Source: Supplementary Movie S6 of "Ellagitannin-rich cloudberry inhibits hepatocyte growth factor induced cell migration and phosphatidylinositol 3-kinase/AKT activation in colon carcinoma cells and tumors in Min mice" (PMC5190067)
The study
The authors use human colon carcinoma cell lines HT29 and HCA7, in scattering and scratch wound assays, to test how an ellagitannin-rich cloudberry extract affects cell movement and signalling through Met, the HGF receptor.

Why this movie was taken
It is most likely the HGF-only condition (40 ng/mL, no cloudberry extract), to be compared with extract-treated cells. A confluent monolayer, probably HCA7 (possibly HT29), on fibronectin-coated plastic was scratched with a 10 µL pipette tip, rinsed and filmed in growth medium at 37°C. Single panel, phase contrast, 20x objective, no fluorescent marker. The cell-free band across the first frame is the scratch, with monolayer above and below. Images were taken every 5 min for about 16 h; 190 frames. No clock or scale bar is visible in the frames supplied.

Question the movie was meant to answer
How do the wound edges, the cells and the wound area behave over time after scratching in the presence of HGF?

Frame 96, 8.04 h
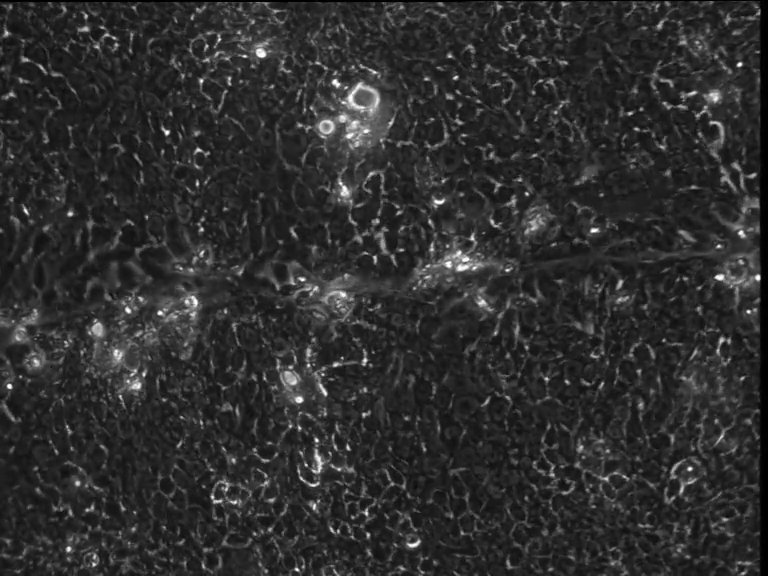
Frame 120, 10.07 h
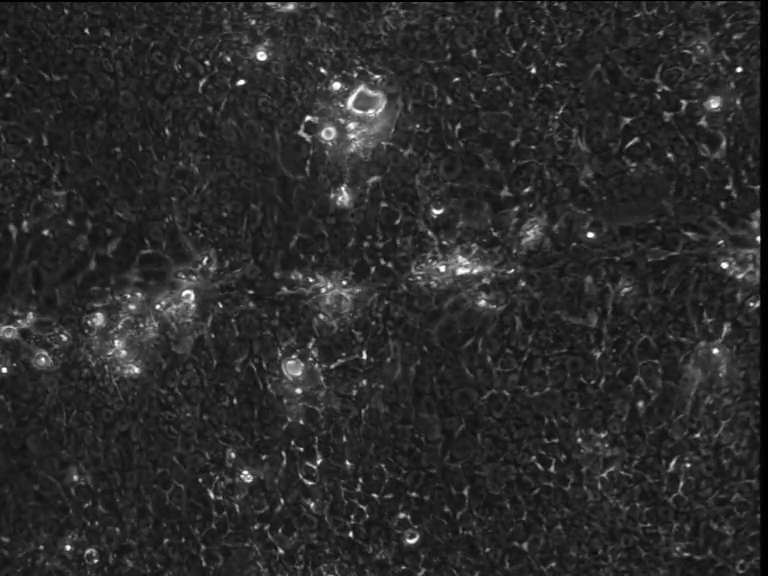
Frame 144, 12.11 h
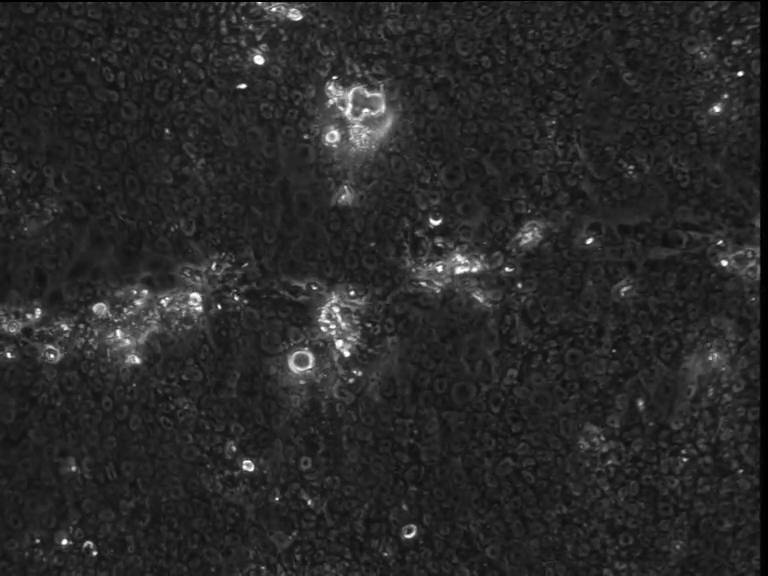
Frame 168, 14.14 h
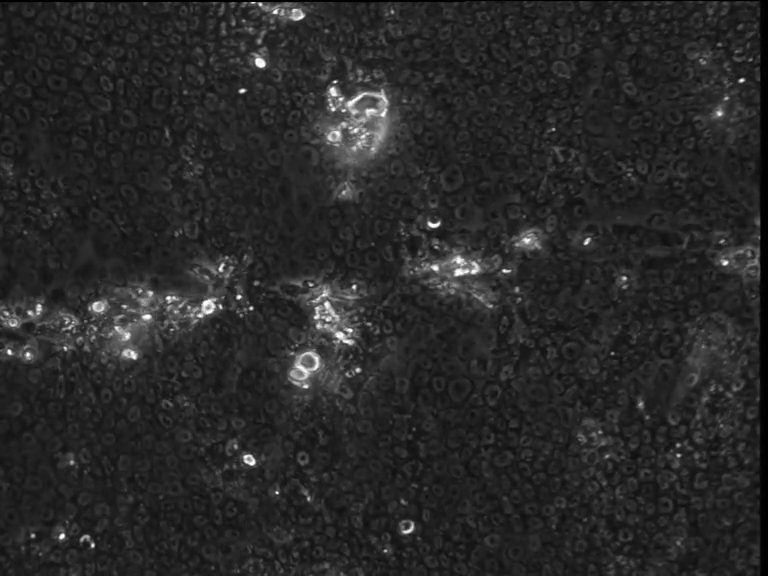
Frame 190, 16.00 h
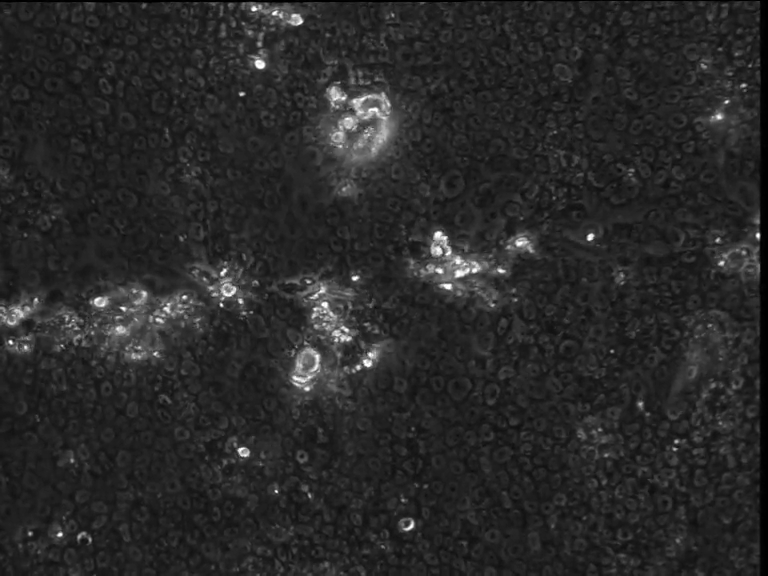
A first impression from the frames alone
One swollen round body becomes two in contact, then their size ranking reverses as if volume passes between them. Seen: a single large ring is present to about 13.1 h and two adjoining rings at 13.21 h. At 13.21 h the ring farther from the wound looks at least as large as the other. By 13.71 h the one nearer the wound is larger, and it keeps enlarging and becomes oval while its partner flattens to a crescent by 15-16 h. Earlier notes argued against cytokinesis but did not discuss the reversal. Inference: this resembles two connected or pressure-coupled blisters, with the smaller emptying into the larger, or one cell engulfing or compressing another (entosis-like). Two daughter cells would be expected to respread. Apparent size could also change through rotation or a shift in focal height.

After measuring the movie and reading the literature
A swelling ring splits; one half refills
In one spot of one colon cancer cell sheet, a slowly swelling round body became two touching bodies within five minutes; one then shrank while the other swelled at a steady rate that did not follow its partner's loss.

Two tests this finding needs could not be completed. There is no nuclear or volume marker, so the bodies cannot be identified; and a verified cell division, needed as a comparison, was sought in three movies and not found. Everything below rests on one event in one movie.

The movie is HCA7 with HGF: Figure 3B of the paper shows the same field. After wound closure a round body in the lower sheet swells for hours, from 128 px2 at frame 126 to 324 at frame 156, levelling off from about frame 152. A notch appears at its lower left in frame 156, and in frame 157 there are two touching rings. The local image change is far above neighbouring steps while the rest of the field is still and equally sharp. The split is real.

The first reader's reversal of ranking is weak. The bodies are equal at frame 157 by one outline and unequal by another; from frame 158 the upper is always larger. It reaches 312 px2 by frame 180 as the lower falls to 65 and flattens into a crescent.

Does one empty into the other? The areas mirror each other (r = -0.91), but so would any rising and falling pair. In sphere-equivalent units the lower loses 157 per frame, later 28, yet the upper gains 106 and 105. A regression gives transfer coefficients near zero, where simulated full transfer gives 0.96-0.98. Full transfer after the split is excluded under these assumptions; a partial leak is not, since the widest interval reaches 0.56.

What caused the split is open. The upper ring keeps the old centre and the second body appears to one side, which favours partial herniation or partition of a swollen body over symmetric division (about 40% against 30%). Evidence against my reading: the two start equal, growth had paused beforehand, the later rate is about 20% lower than before, about 19% of projected volume is unaccounted for, and an early arc beside the body could be a hidden partner. Entosis and an overlapping second body also remain.

The extract-treated HCA7 movie has one ring pair with step changes, unmeasured and not the same sequence; 0 of 4 opened movies repeat it. The paper does not mention these bodies in the passages read, and its panels end earlier. Two-lumen theory is the nearest known idea. A nuclear marker with a volume dye in z-stacks would decide.

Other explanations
1. Cell division of a rounded cell (30%). For: equal areas at f157 (179, 175), one-interval separation, roughly cell-sized, growth plateau just before. Against: at least 2.5 h of swelling before; separation not symmetric about the old centre (0.7 vs 13 px); upper then gains 2.3-fold in projected volume in 1.9 h; neither clearly respreads. Positive control failed: 14 candidate strips in each of main, S5 and s003 gave no division I could verify, so this is not excluded.
2. Smaller emptying into larger after the split (5-8%). For: opposite trends. Against: rates do not match, coefficient near zero where full transfer gives 0.96-0.98. A partial leak remains possible. Transfer during the split itself is a different, untested claim.
3. Entosis or cell-in-cell, with inner-cell release or division (10-12%). For: arc beside the body from f84, late crescent; inner cells can divide or escape (PMC7563411). Against: no nucleus visible, no engulfment seen.
4. Two pre-existing bodies, one tilting or rising into view (10%). For: projection only, stacked region, early arc, possible local focal change. Against: the upper outline falls from 324 to 179 in place with no global focus change.
5. Codec or tracking artefact: negligible for the split; real for the ranking at f157 and for all outlines after f180.

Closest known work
Nearest opened: PMC8445475 (passages), theory of two joined lumens in which one shrinks while the other grows, including 'reversed coarsening'. Same: a pair with opposite size trends. Differs: theory for embryo microlumens exchanging through a bridge; here gain does not follow the partner's loss.
PMC10690596 (opened by passages): fluid-filled epithelial domes that contract or swell when tension and pressure are perturbed. Differs: multicellular domes, AFM, no one-to-two event.
PMC7563411 (opened by passages): entosis, inner cell may divide or leave, crescent nucleus. Differs: diagnosed by nuclear stain, unavailable here.
PMC8885824, PMC9928585 (search openings only): unequal daughters in asymmetric division. PMC8664257 (search opening only): Hydra inflation and deflation cycles.
What is left as new: one unlabelled sequence of swelling, split and unequal aftermath in HCA7 cells; no new mechanism shown.

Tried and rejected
- Polar outlines: too round for the flattening lower body, and disagree with watershed on ranking at f157. Watershed fails on the crescent after f180; all fits stop there.
- Raw correlation as evidence of transfer: trend-driven; replaced by rates and a coupling regression with synthetic control. The synthetic control tests the calculation, not the optics.
- Event scan of main: many abrupt changes elsewhere are unrelated; two sites viewed are a fragmenting cell and debris-like change, not ring splits.
- Large ring cluster in the upper sheet becomes lobed, not split this way.
- S8 pair: step changes at f72-80 and f111-128, one body gone by f128; not measured, weak analogue.
- Mitosis positive control: 14 strips each in main and S5 and s003 (cell line not verified, saturated); none gave a verified division.
- One frame request failed on a wrong folder name.

